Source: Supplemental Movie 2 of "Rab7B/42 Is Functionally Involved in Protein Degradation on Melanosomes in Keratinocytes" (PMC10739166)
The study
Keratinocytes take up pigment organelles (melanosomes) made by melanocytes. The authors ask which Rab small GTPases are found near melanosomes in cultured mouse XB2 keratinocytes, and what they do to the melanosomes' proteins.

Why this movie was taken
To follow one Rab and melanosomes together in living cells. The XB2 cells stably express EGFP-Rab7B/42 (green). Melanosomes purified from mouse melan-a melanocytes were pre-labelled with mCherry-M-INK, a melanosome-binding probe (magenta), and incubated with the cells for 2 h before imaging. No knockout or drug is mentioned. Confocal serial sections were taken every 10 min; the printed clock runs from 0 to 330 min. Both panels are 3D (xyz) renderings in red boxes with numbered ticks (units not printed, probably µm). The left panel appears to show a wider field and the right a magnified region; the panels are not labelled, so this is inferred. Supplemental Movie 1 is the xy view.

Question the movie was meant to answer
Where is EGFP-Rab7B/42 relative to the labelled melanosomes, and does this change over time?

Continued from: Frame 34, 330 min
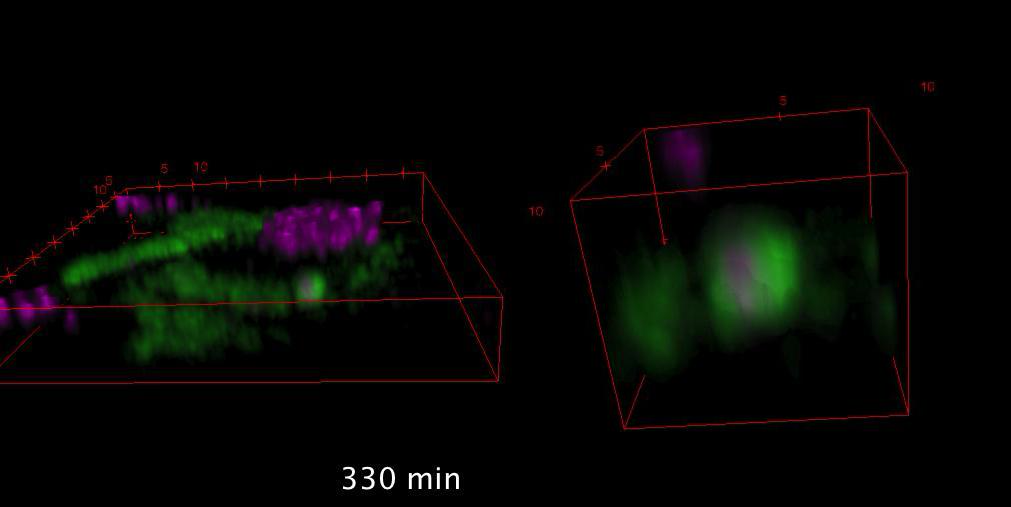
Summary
Keratinocytes engulf melanosomes and sort them through endosomal compartments, where active Rab GTPases can recruit effectors for transport, fusion or maturation. At 0 min, EGFP-Rab7B/42 fills the cell's depth and the magnified melanosomes lie mainly along its upper face. From 30 min, one M-INK-positive melanosome lies inside the Rab-containing volume, without obvious enrichment. Rab7B/42 lies beside and below it by 60 min and forms a cup by 100 min, then loosens by 120 min and overlaps it at 140 min. From 150 min it flanks the core to the end, tightening at 300-310 min and then shifting sides. In the companion single-plane view of the same cell, the ring rises from about 1.3 times the local cytoplasm at 30-60 min to 1.5 at 100 min and 2.3 at 300-310 min, while the cytoplasm changes little. A second melanosome at the nuclear edge carries both labels from 10 min, gains more Rab7B/42 around 100-150 min and keeps it to 330 min. Rab7B/42 may load onto the enclosing membrane, or Rab-positive late endosomes or lysosomes may gather there. M-INK persists on both. Most of the upper cluster stays uncoated.

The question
The movie answers the question well for two melanosomes. Rab7B/42 is at first mostly apart from them, then becomes concentrated around each. The frames at 0, 60, 100, 150-230 and 330 min show this best for the magnified melanosome; the second is clearest at 10-30 and 110 min, before the upper cluster hides it. The change is gradual, fluctuates, and follows a different schedule on each. It is not general: the large upper cluster shows no more Rab7B/42 than its surroundings. The first melanosome over the front cell is a poor negative example, because it crosses the whole cell between about 110 and 190 min and was probably never inside. Two melanosomes in one cell, axial blur and no membrane marker leave the frequency, exact membrane and functional effect unresolved.

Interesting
Rab7B/42 coats two melanosomes while many beside the second stay bare. The cluster may still be on the cell surface, or it may be engulfed pigment collecting over the nucleus, as in skin (PMC10379423), without the right maturation stage. The difference is clear, its cause is not. A plasma-membrane marker with surface quenching, plus Rab5 and LAMP1 markers, would separate these.

The coat changes sides, closes at 300-310 min and is lopsided again by 330 min, in the tilted and single-plane views alike, so viewing angle is not the whole cause. Endosomes docking and leaving, Rab exchange on one membrane, or rotation remain possible; confidence is moderate. Faster imaging, FRAP and GTP-locked or GDP-locked mutants could test it, with correlative electron microscopy to show the membranes.

M-INK persists through about 180 min of sustained enrichment. The probe binds melanin (PMC7697890), and melanin is long-lived in cultured mouse keratinocytes (PMC10379423), so its survival does not argue against protein breakdown in the same compartment. Persistence is clear, protein loss is untested. Rab7B/42 knockdown and lysosomal inhibitors, with assays of several melanosome proteins, would test this.

